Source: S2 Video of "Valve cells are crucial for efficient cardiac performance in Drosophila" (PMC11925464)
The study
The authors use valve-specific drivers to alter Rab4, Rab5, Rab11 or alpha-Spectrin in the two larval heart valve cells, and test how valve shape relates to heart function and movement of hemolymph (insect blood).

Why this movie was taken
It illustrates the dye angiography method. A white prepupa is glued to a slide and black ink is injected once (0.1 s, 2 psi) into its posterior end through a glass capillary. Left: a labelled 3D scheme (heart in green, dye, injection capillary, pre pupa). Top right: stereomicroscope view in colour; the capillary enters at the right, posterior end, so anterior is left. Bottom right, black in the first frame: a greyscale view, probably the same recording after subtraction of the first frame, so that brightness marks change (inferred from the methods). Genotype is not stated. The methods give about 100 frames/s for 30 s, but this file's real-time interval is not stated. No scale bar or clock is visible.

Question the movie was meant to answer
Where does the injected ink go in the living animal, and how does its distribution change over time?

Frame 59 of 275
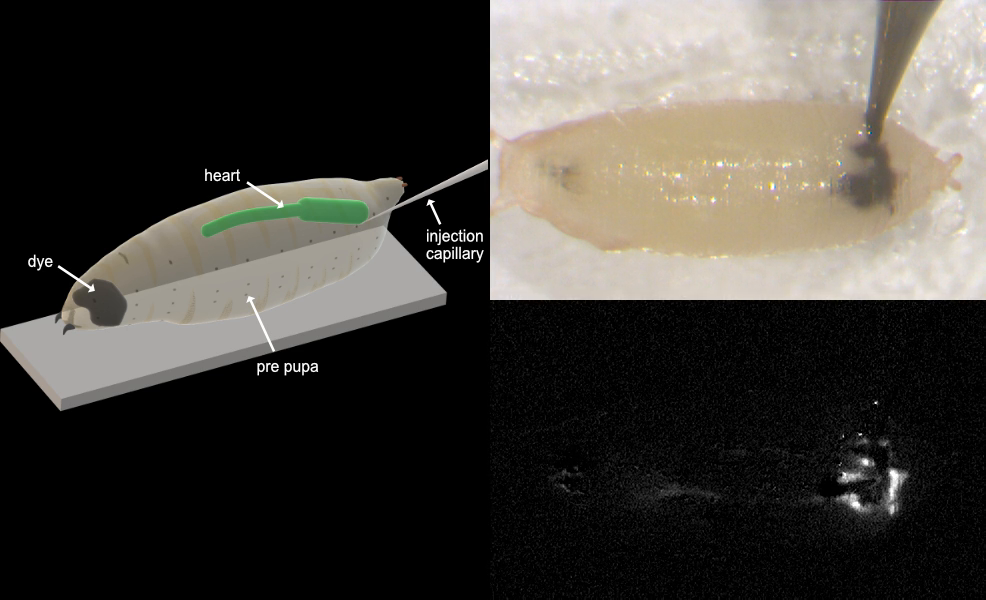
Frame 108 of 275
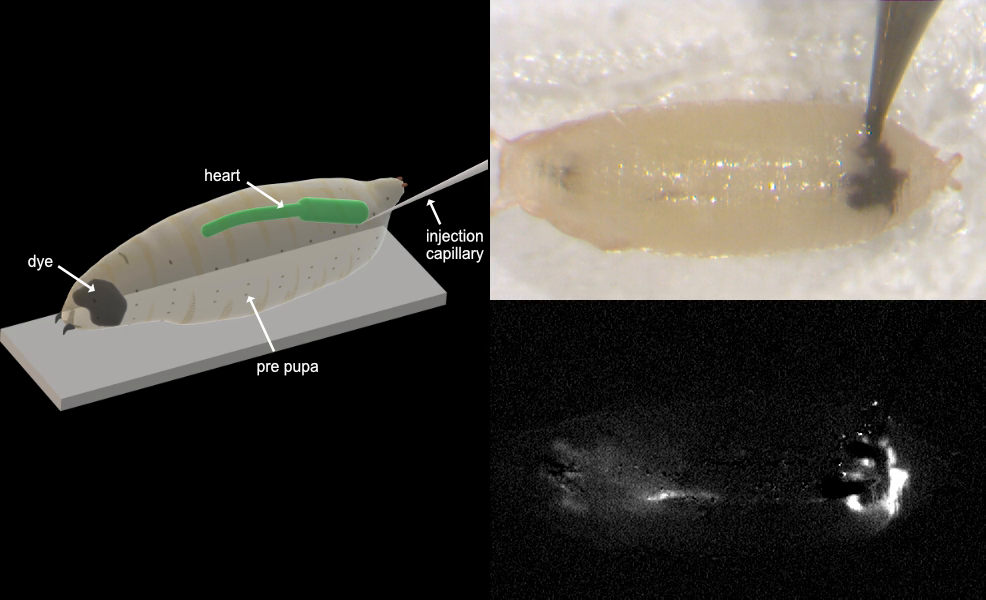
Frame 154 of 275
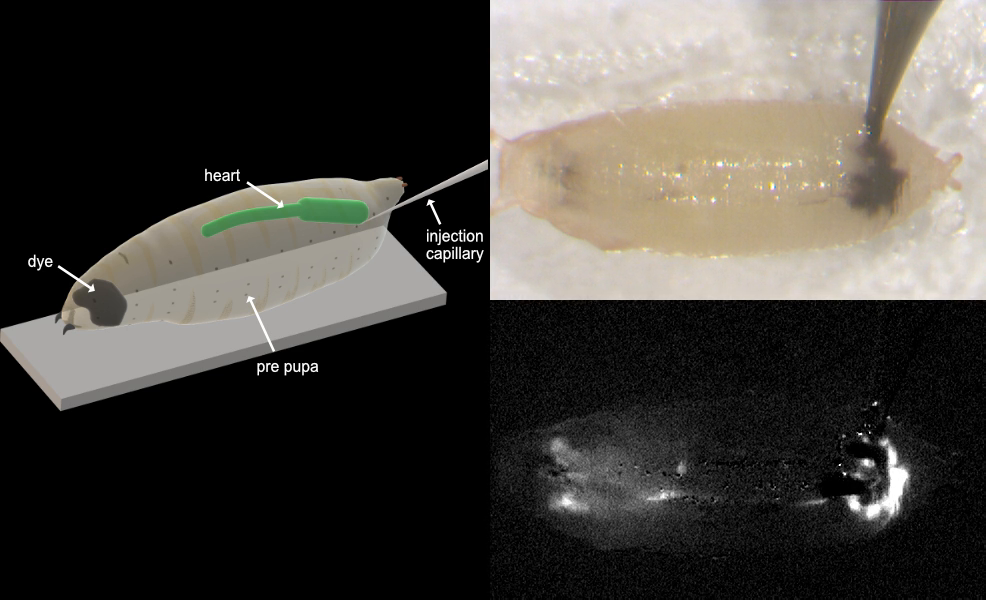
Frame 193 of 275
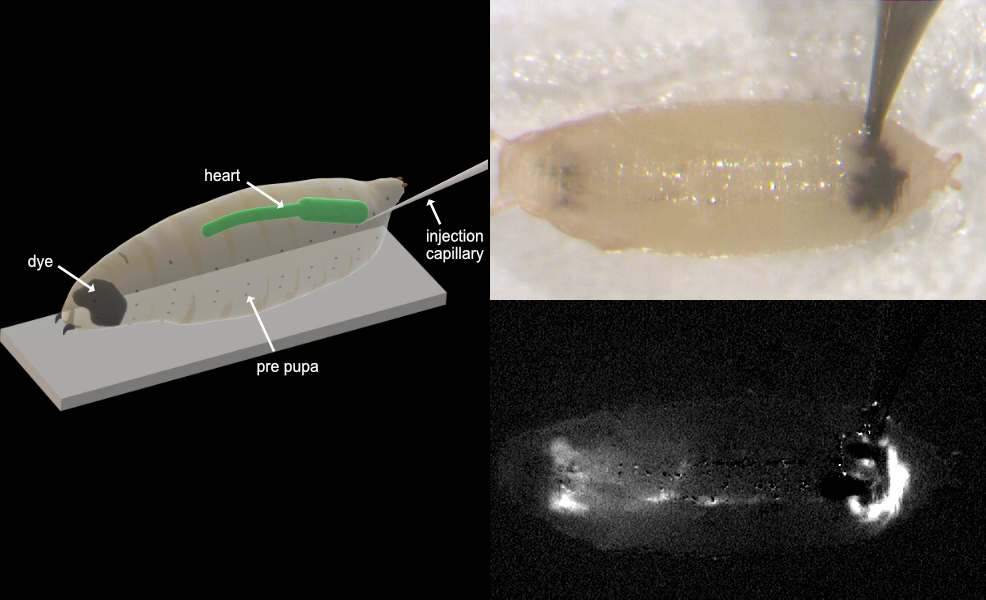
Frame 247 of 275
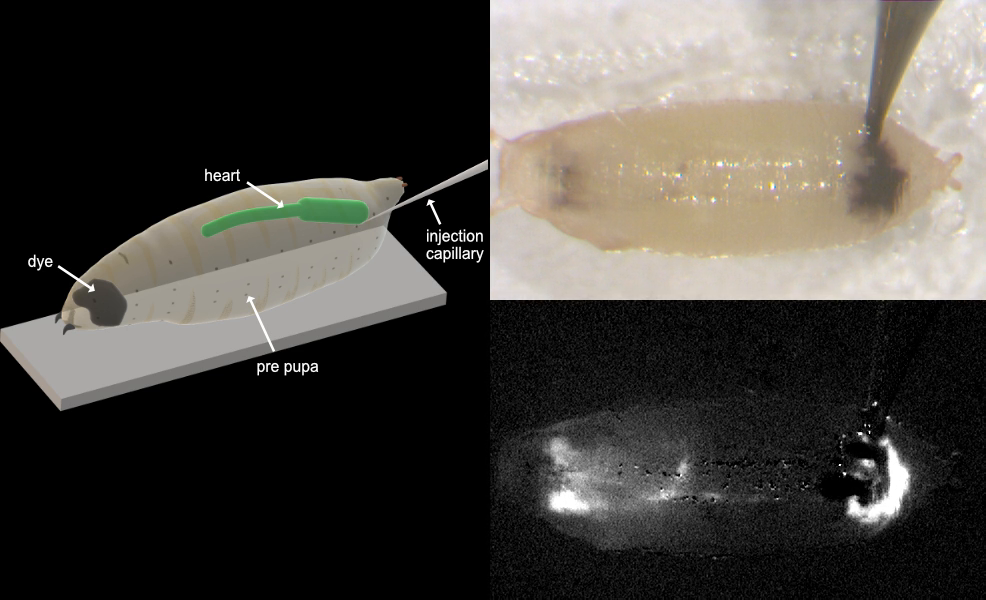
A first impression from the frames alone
Head ink patch appears as an abrupt step, out of proportion to gradual delivery by boluses. Seen: the kymograph shows weak gradual signal here from about frame 70. Near frame 141 a dense patch switches on almost at once, becomes narrower near frame 172, then broadens again in smaller steps. Boluses leaving the pool are getting paler over this period, so a sudden gain is not expected from steady delivery. Inference: a local compartment or gap between tissues beside the pharynx or brain may have opened, or a head movement may have shifted already concentrated ink into view. This would make head filling depend on a gate or reservoir and not only on cardiac output, which matters if head arrival is used as a readout of heart function.

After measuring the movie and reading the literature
Ink beside fly mouthparts darkens in bursts
In one injected fly prepupa, two spots beside the mouthparts darken with ink in two clear bursts, each lasting one to two heartbeats, separated by a pause, although the heart keeps beating and the boluses are getting paler; the cause is unknown.

The fly heart sends blood through the aorta into the head. Here ink is the tracer, in one prepupa. The question is whether a patch beside the mouthparts darkens suddenly, out of step with delivery.

Two tests of a mechanism came out against it. Filling did not follow mouthpart motion in shift tests, and the rest of the head did not lose rate when the patches gained (r -0.10, p 0.36). So I leave the cause open. Depth, muscle activity and repeat animals cannot be tested with these files.

The darkening itself is real in the colour recording. Absorbance rises from 0.068 at frame 140 to 0.145 at frame 159, then is flat to about 175. Frame 141 holds the largest single gain but under a fifth of the rise, so the event is a fast ramp over about 1.5 heartbeats; display contrast sharpens it. The narrowing near frame 172 is not there at half-maximum width.

There are two clear local bursts, frames 140-158 and 177-197, and one weaker, 234-252. They survive moving the region (22 to 25 of 25 positions per contrast) and appear on the opposite flank. The two patches took 40%, 8% and 50% of the head's ink gain in the first burst, the pause and the second burst. An earlier rise at 98-117 is shared with the head as a whole and is not counted. Aortic pulses meanwhile weakened: one pulse was followed by a patch gain of 0.0008 and a later, smaller one by 0.044. Local filling is therefore not simply proportional to the latest pulse.

Against a special gate here, uneven filling is common in this head: 42 of 60 tiles exceed a smooth-filling null, and whole-head gain also wavers. A lasting shift of ink towards the cuticle, or ink reaching tissue gaps in turn, could look the same. Sideways movement is unlikely, and no duplicated frame or global jump was found.

The paper uses a 15x15 pixel head region at 30 s and ascribes filling to continuous pumping. Figures 2, 3, 7 and S1 show no head time course. Nearest is an earlier Drosophila head-dye assay with four time points. Hemolymph moved by muscle or partly compartmented is known elsewhere, and pupariating larvae contract. What is left as new is small: a description of uneven local filling in one animal. It does not weaken the paper's genotype differences. Reanalysing the ten control recordings per line would show whether it recurs.

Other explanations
1. Optical depth change, about 25%: concentrated ink is lifted nearer the cuticle without net transport. For: 2D reflected view; slow mouthpart shifts. Against: gain is kept (drawdown at most 0.0054), but a lasting shift would look the same.
2. Passive uneven spread, about 20%: ink front reaches tissue gaps in turn. For: 42 of 60 head tiles are uneven, few unequal bursts. Against: the two flanks burst and pause together (rate r 0.64, p 0.038, one test on few events).
3. Variation in delivery to the whole head, about 5%: fits the 98-117 rise (whole-head slope 0.00047 versus 0.00022 afterwards) and whole-head peak near 149. Against for later bursts: at 177-197 the head as a whole gains no faster (0.00020) and pulses are weak.
4. Sideways head shift, about 3%: frames 133-139 to 141-146 give darkening 26.6 versus lightening 2.5, not equal and opposite; both flanks darken.
5. Frame or display artefact, about 2%: no duplicates; at frame 141 0.5% of tiles jump, median 1.1%. Display saturation exaggerates the edge (4% of core at frame 150, 87% at the end).

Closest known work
Nearest, PMC3708815 (opened): tracer in the head of Drosophila pharate adults as a heart readout, four time points over 3 min. Same assay idea; what is left as new is only the within-beat-scale unevenness at two head sites in one prepupa.
PMC8184853 (opened): pupariation motor program with whole-body and anterior muscle contractions; a candidate driver, no ink in the passages read.
PMC6465363 (opened): beetle hemocoel functionally compartmented during some abdominal movements; pressure, not dye.
PMC2944847 (opened): mosquito abdominal contraction bursts move hemolymph outside the heart; adult abdomen.
PMC3061581 (opened): extracardiac pulses in Manduca pupae by MRI; no local head filling in the passages read.
Not reached: Choma 2011 and Wasserthal 2007, seen only as citations.

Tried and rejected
Frame duplication or splice: rejected.
Sideways displacement: disfavoured.
Narrowing near frame 172: not found.
Beat-by-beat steps: weak, correlation at most 0.17.
Mouthpart coupling: looked promising by eye, failed shift tests.
Trade of ink with the rest of the head: not found.
Four local bursts: cut to two clear and one weaker, because the 98-117 rise is shared with the head.
Smooth-fill null as proof of a local event: dropped, since 42 of 60 tiles pass; its nulls reach 0.40 and 0.59 against 0.76 and 0.98 seen.
Fixed period: not claimed; spectra give about 44-47 frames from too few unequal events.
The burst map used windows chosen on the patch, so it is descriptive.

